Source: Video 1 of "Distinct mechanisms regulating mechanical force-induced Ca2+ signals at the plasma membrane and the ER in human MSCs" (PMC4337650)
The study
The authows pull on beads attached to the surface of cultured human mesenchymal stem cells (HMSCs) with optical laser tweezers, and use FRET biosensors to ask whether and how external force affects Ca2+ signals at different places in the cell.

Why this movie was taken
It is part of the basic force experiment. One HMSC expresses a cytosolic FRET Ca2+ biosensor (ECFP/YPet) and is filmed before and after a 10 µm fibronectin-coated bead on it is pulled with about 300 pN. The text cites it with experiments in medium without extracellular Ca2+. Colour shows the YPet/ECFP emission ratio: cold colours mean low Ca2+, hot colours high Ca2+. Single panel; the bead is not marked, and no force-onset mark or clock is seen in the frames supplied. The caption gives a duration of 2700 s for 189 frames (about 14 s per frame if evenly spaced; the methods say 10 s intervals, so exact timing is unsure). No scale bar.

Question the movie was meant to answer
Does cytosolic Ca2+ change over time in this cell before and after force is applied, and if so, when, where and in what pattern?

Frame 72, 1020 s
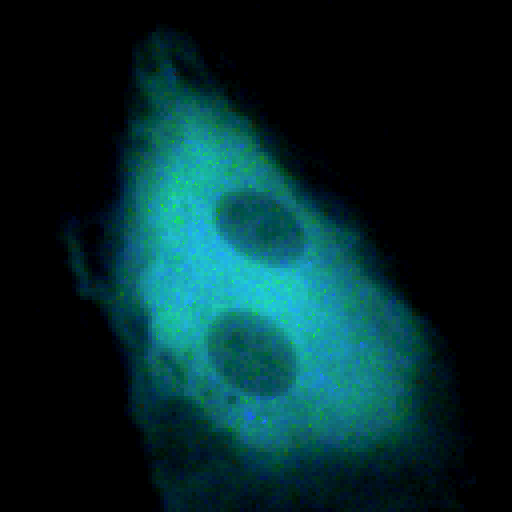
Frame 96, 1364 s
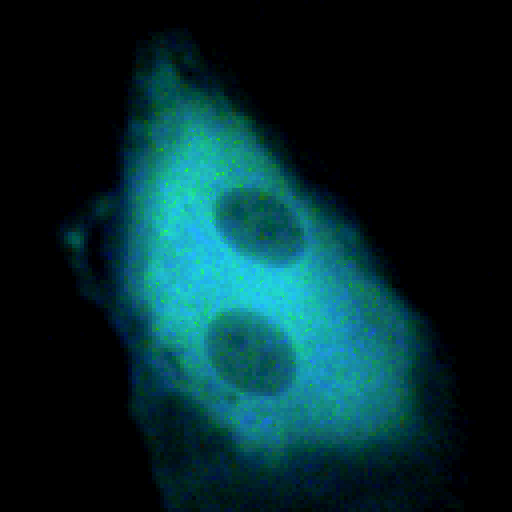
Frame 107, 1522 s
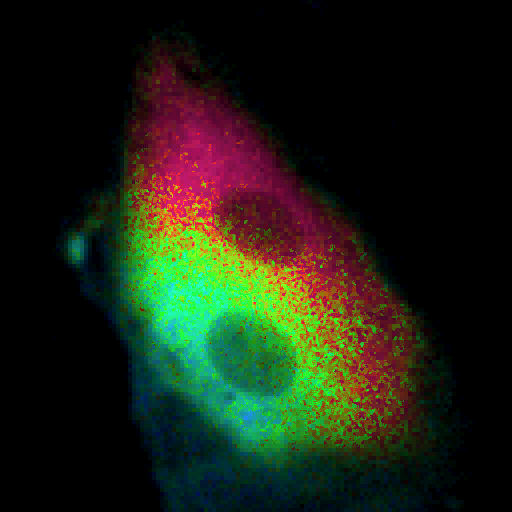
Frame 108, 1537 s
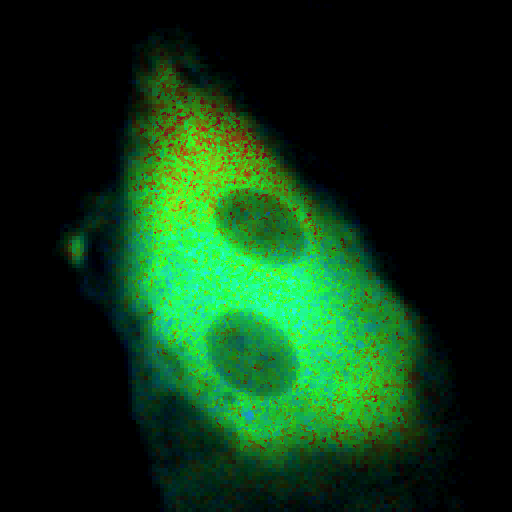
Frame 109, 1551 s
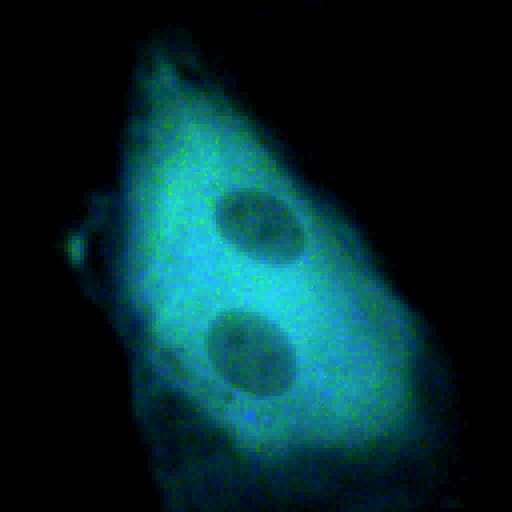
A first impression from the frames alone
The visible initiation site moves to the opposite side of the cell between the pre-Force and Force periods. Seen in the frames: the 919 s rise is highest in the thin margin on the process side of the lower nucleus, while the upper half is at rest. After the Force label, ordered rises start at the far flank (2097, 2169, 2355, 2441, 2571 s). Inference: force may create or unmask a new sensitive site rather than just speed up the existing one, through local integrin-actin-ER coupling, IP3 production or Ca2+ entry. The 862 and 2039 s origins fall between samples, so only a few events support the switch.

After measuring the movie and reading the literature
Calcium rises favour one edge after pulling
In one stem cell, all 10 calcium rises whose early phase was caught after a bead was pulled were higher on the side the bead was pulled towards, but one of only two such rises before the pull also favoured that side, so a force-made switch is not shown.

The claim needs the early site to differ before and after the pull, and the change to follow force. The first is only partly met and the second cannot be tested here. There is one cell, no unpulled movie and no moved bead.

What speaks against the switch comes first. Three events occur before Force. One, f61, is global when caught. One, f65, begins at the lower-left margin, as the reader saw. The third, f107, was left out: upper right, top and flank are high (0.501, 0.496, 0.456) while the process side is near rest, and a frame later the process side rises as they fall. Its hottest patches are upper right and top, so it is not a clean flank start, but it is not a process-side start either. The stated refuter is partly met.

After the pull, 10 of 12 events have a resolved early phase, and in all 10 the right side exceeds the lower left (f152 0.477 versus 0.028; f161 0.271 versus -0.004; quiet difference 0.000 ± 0.003). The newly rising patch is flank or lower right in nine; f171 is marginally upper right. Some rises spread through the cell (f147 to 148, f165 to 166); f161, f175 and f180 vanish by the next frame. f147 is faint, f158 sits lower, and f143 and f178 are unresolved.

Compared event by event, the pre/post contrast gives p=0.17 or 0.015, depending on f107. Keeping the order of events gives p=0.17 or 0.083. The dominance is visible; its link to the pull is not established.

Fig. 1C places the bead between the nuclei with its arrow rightwards. Nine of ten post-pull foci lie within 30 degrees of that axis, by hand registration. So the flank is the side the bead is pulled towards, which makes a tension effect worth testing.

Mechanism is inferred. Medium is Ca2+-free with EGTA, TG and 2-APB traces stay flat after force, and a whole-cell IP3 sensor does not move. Gd3+, La3+ and streptomycin also abolish the response, so membrane channels matter too. Actin-tethered IP3R clusters can fire at a few fixed sites, but nothing here images them.

The paper plots this cell as an average, and none of its nine figure files maps origins. Its nearest relative, from the same group, describes stretch-induced local rises near a probe that spread in hMSCs, with influx needed. I judge this a new case of a known kind: several early sites, one dominant after the pull, force as cause about 0.25.

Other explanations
1. Sites drift or run in series without regard to force (about 0.40). For: two pre-pull events already disagree; order-preserving p=0.083-0.17. Against: the same region leads all 10 resolved post-pull events.

2. Force biases starts to the edge on the pull side (about 0.25). For: 10/10 events, 9/10 within 30 degrees of the pull axis; the paper's response needs actin, microtubules and myosin activity. Against: f107; one cell; no reversal; focus lies away from the bead.

3. Higher general excitability repeatedly exposes the most excitable site (about 0.25). For: 3 events before, 12 after; f107 shows the right side could already rise early. Against: f65 began elsewhere.

4. Sampling or display artefact (about 0.10). For: 10 s frames miss starts (f61, f143); f107 is already advanced; the palette saturates; appearance changes at f134-135; the two FRET channels are taken through a filter changer. Against: the flank is readable before Force (0.456 at f107), and small foci exceed quiet noise.

Ca2+ entry is unlikely in Ca2+-free EGTA medium, although Gd3+, La3+ and streptomycin abolish the response, so plasma-membrane channels matter in some way. Local IP3 production is disfavoured by the flat IP3 sensor trace, but that is a whole-cell trace and cannot exclude a small local rise.

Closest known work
Nearest: PMC4203723 (opened; text only). Same group, hMSCs, FRET sensor: prolonged substrate stretch gives a local Ca2+ rise near the probe that spreads distally, said to resemble spontaneous oscillations. Differs: needs extracellular Ca2+, no prior spontaneous activity, no within-cell change of start site in the passages read. Left as new here: a right-flank-dominated train in Ca2+-free medium, on the side the bead is pulled towards, in one cell.

PMC3203865 (opened): HUVECs on locally vibrated gels; when PLC or the ER is blocked, responses stay near the probe. Differs: influx-started, endothelial, no repeated-origin map.

PMC8302619 (opened): KRAP tethers IP3Rs to actin and licenses a few immobile puff sites; puffs persist without extracellular Ca2+. A possible mechanism for a fixed edge site. Differs: HeLa, caged IP3, no force.

PMC5702060 (not opened; abstract): many immobile puff sites per HEK cell.

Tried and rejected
Refocusing making the flank newly visible: rejected as sole cause (flank 0.456 at f107). Colour noise: rejected by quiet frames. Localised flank precursor before Force: none found outside the three events. Late hot top end as an origin: treated as residual in f66, 153, 159, 172, 179; the same ambiguity limits f107. Video 2 as a repeat: no spatial order. A significant switch: failed when event order was preserved.

